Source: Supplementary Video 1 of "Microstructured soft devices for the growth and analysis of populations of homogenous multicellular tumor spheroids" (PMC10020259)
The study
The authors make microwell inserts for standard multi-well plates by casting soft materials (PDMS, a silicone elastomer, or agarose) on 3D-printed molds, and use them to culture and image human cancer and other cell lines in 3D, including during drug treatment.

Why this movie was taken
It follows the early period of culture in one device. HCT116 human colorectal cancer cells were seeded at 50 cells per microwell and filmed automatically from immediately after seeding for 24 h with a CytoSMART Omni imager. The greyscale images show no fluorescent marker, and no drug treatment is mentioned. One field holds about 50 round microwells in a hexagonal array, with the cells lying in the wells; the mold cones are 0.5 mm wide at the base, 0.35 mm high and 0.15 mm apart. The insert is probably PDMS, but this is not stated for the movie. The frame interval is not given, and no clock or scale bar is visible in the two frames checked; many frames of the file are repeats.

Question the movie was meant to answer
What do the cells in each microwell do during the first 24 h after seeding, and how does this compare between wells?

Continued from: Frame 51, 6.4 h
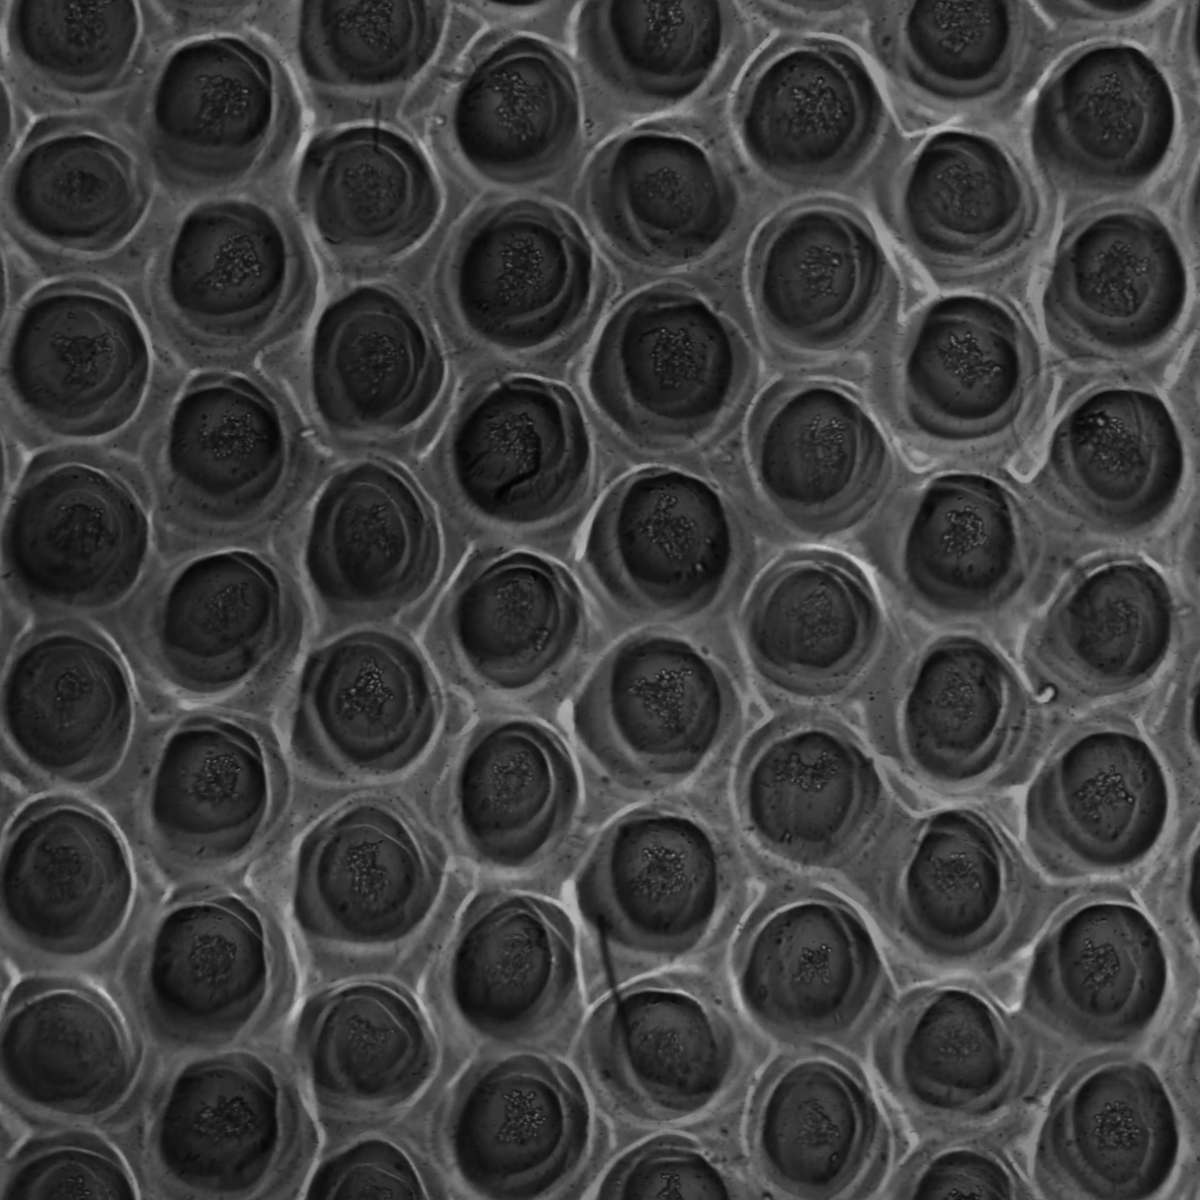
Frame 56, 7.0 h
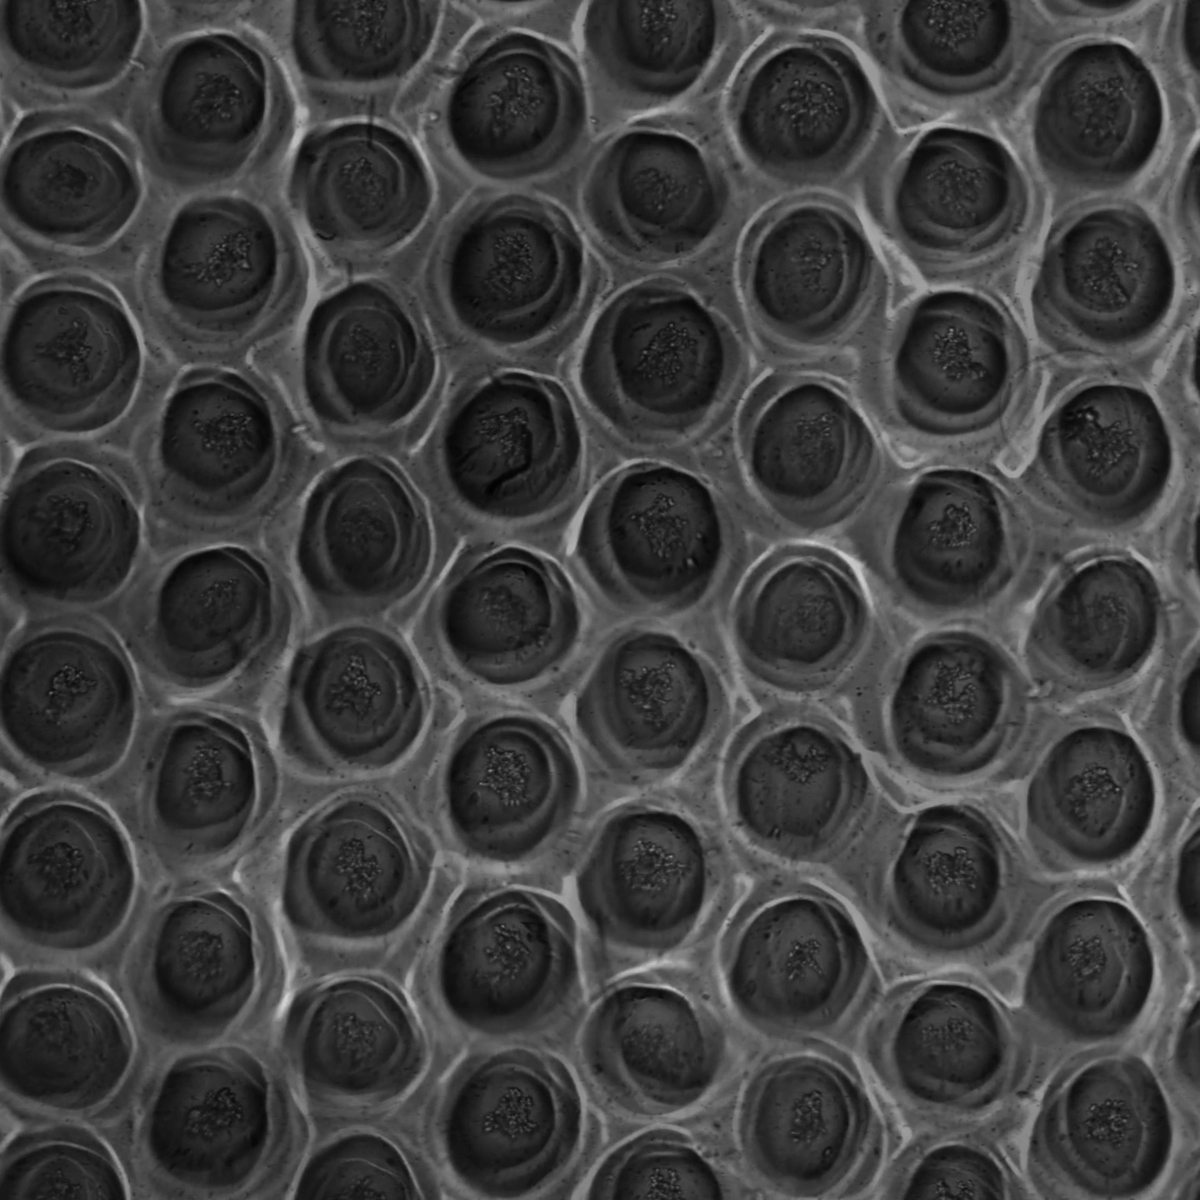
The HCT116 cells keep exchanging neighbours within their patches, and what one well gains in compactness another loses. The crosswise band seen at 6.4 h has folded into a wedge with its two arms raised. In a well nearby, a blocky group has opened into a narrower cluster with thin arms, and in the well beside the wedge a broad patch is notched from one side, as if cells there are parting.

The band changes shape without scattering, which suggests that its cells are already partly linked, probably by early cadherin contacts, and that local pulling bends the group before it can round it. A notch in an otherwise joined patch would fit the same pulling where contacts are few. Passive sliding remains possible. Several other patches look crisper where their wells' apparent outlines changed, so I read that as optical. Distinct cells and ragged borders show that patch-wide tension has still not taken over.

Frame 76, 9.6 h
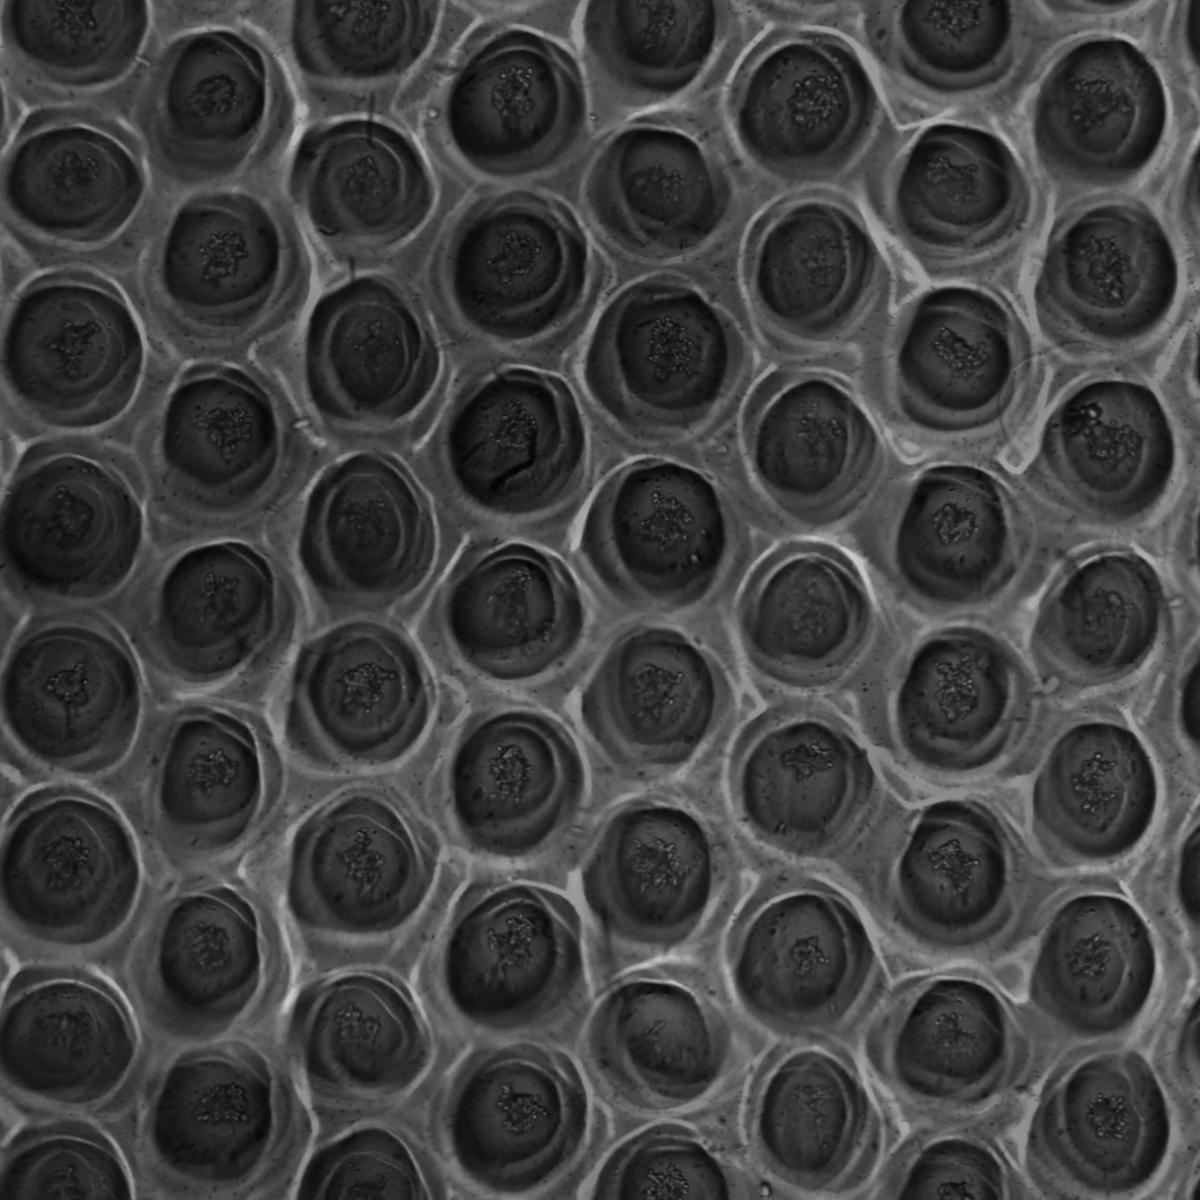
The HCT116 cells now behave more like linked chains and clusters than loose grains, although the patches as a set cover about as much floor as they did at 6.4 h. The two-armed wedge folds its arms inward by about 7.9 h and ends as a short, dense band. In a well beside it, the notched patch opens into a C around a clear space, widest at about 9 h, then closes into a narrow column by 9.6 h. A diagonal chain elsewhere also shortens into a chunkier cluster.

Arms that fold in without shedding cells suggest contacts strong enough to carry force, probably cadherin junctions coupled to actomyosin, though unlabelled images cannot show this. The C may have opened where contacts were weak, before neighbours rejoined: a whole arm of cells swung away and back and stayed attached, which is hard to explain by passive sliding alone.

Progress is uneven: other patches stay broad, and one now trails a thin tail. Fading in some wells is probably optical. Grains remain visible, so no spheroid has formed.

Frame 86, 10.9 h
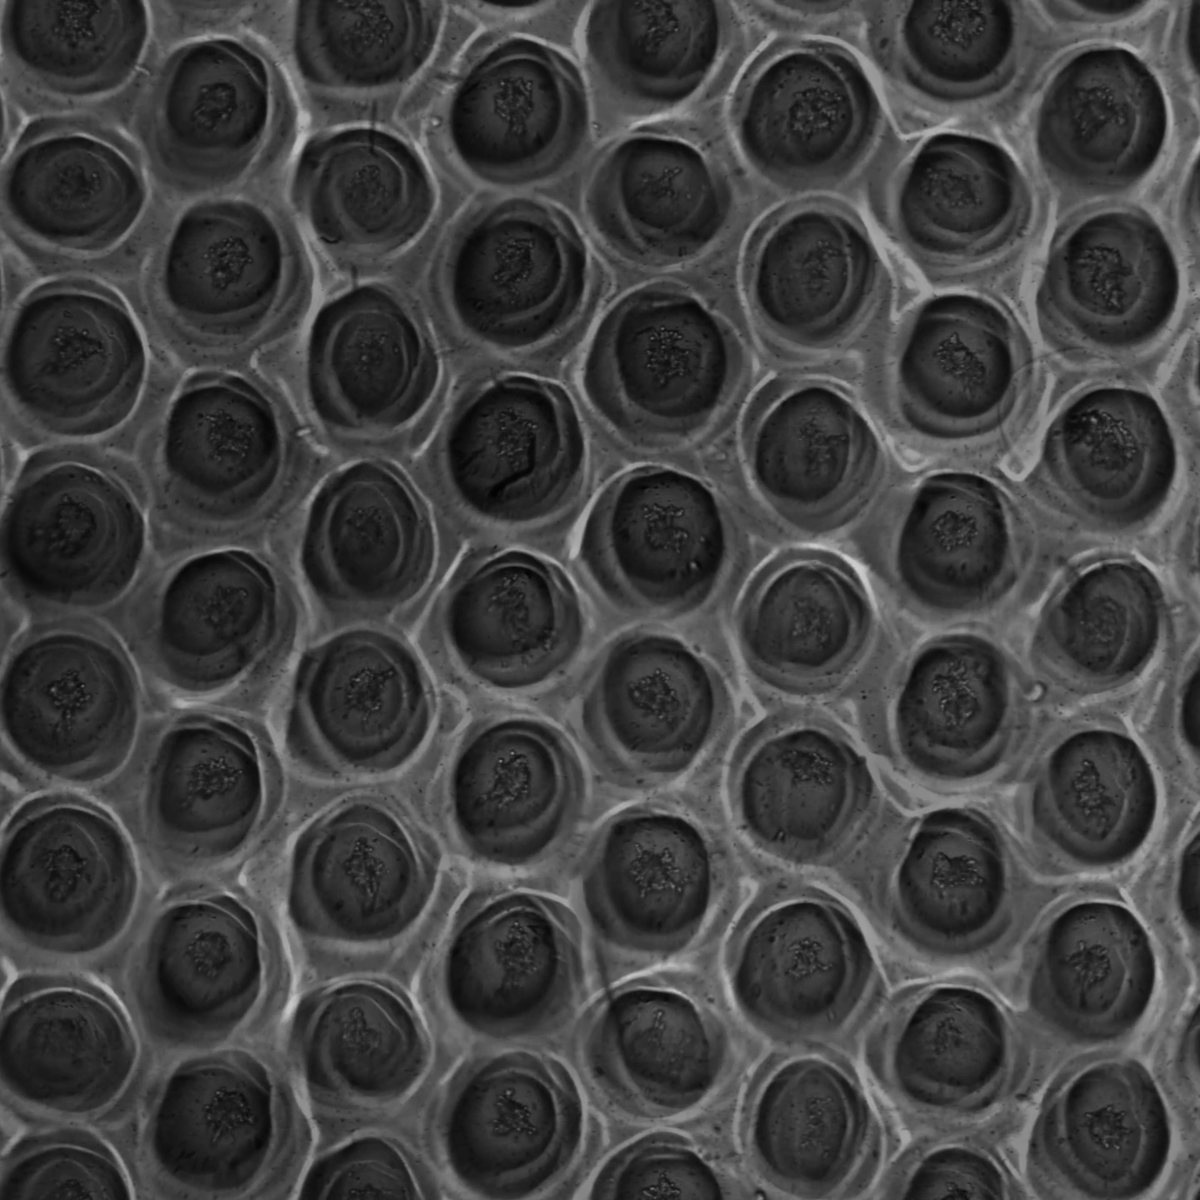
The HCT116 clusters begin to tighten across the array: since 9.6 h, 13 of the 22 clearest wells have lost more than a twentieth of their footprint and only one has clearly spread. The step is modest, about 8% in a typical well, and individual groups still reverse. In one well, the patch pulls from a spiky form into a small block by 10.2 h, then spreads crosswise with short arms by 10.9 h. Just below and to one side, a compact group sends out thin projections. By contrast, the column formed from the C-shaped patch stays continuous, and the folded band, off-centre in its well, remains dense.

A shared decrease after hours of reshuffling suggests that pulling between linked cells is starting to outweigh protrusion and crawling, while the renewed arms show that both still compete. Cadherin contacts coupled to actomyosin could let cells slide past one another without separating, though the molecules are unseen. Temporary fading at 10.2 h makes the intermediate shapes less certain. These are still irregular chains and clusters; grains and ragged borders rule out rounded, compact spheroids.

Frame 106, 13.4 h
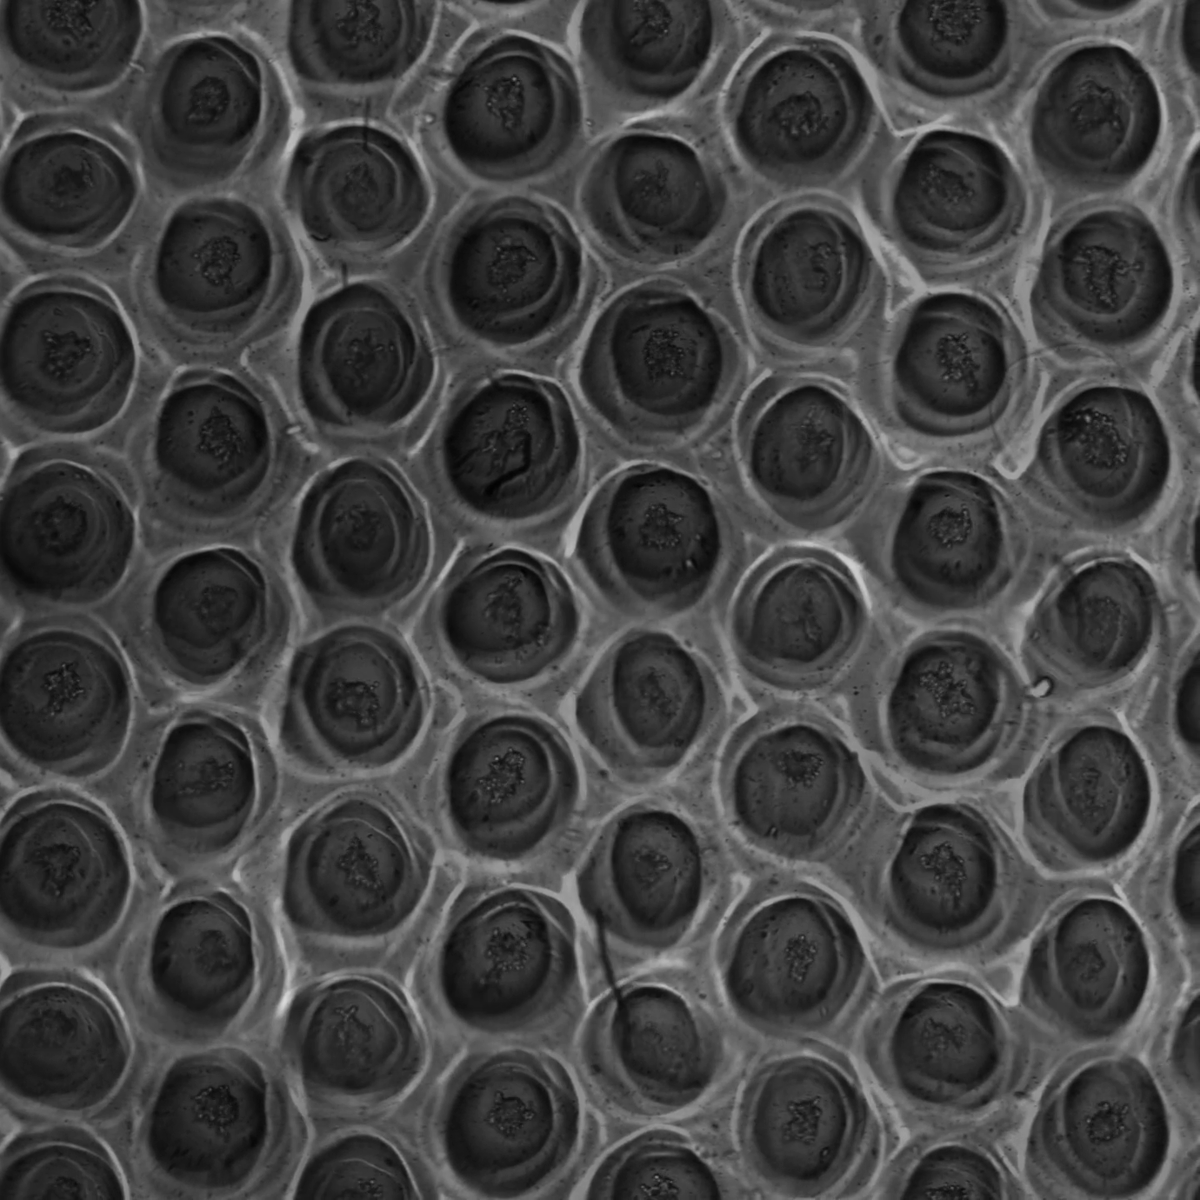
The HCT116 clusters are holding together while they change shape, and tightening continues in about half of the clear wells, with almost none spreading. The group that had sent out thin arms at 10.9 h draws them in over the next two hours and ends as a small, dense oval. In the neighbouring well, the crosswise patch shortens into a diagonal block by about 12 h, then lengthens the other way into a branched column by 13.4 h, without obviously shedding cells.

A cluster that turns and stretches without scattering is probably held by contacts strong enough to transmit force, yet loose enough for cells to slide past one another. Cadherin junctions under actomyosin tension would fit, with protrusion still reopening some groups. The folded band stays dense and in place, but the column formed from the C-shaped patch does not hold its shape: from about 11.5 h it leans into a diagonal, branched group that stays connected. An upright column in the well diagonally below it fades at 13.4 h as its well outline changes, which is probably optical. Some divisions may have begun, but cells cannot be counted here. Most borders remain lumpy, with no smooth spheroid.

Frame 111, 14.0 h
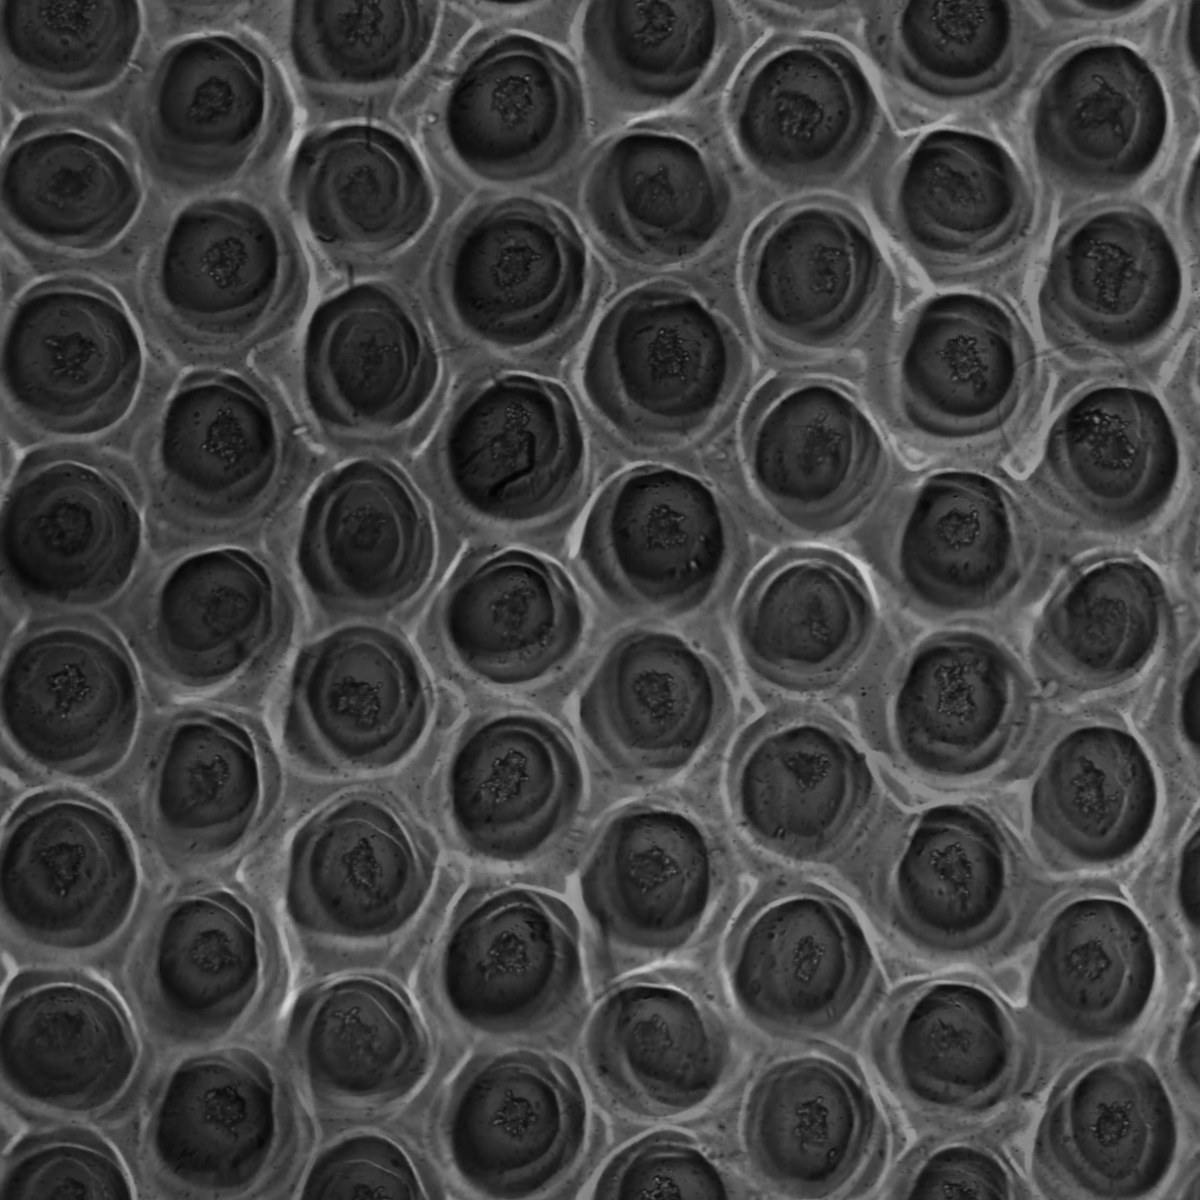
The HCT116 clusters are pulling in loose arms while most keep their overall place and size, so this half hour is local remodelling rather than a new stage. In one well, a column of cells loses most of the side arm it held out at 13.4 h. In another, a branched, spread group gathers into a blockier upright one, and a crosswise patch elsewhere draws into a narrower slanted cluster. One large patch goes the other way and seems to open a clear space between its cells.

Arms that shorten as the main group persists fit cells being drawn back by contacts that carry force, probably cadherin junctions under actomyosin tension, although retracting protrusions alone could do this. The gap would fit tension pulling where adhesion is weak. Several clusters that were faint at 13.4 h are clear again, which supports an optical cause for that fading. Borders remain lumpy and grains visible, so cohesion still precedes rounding.

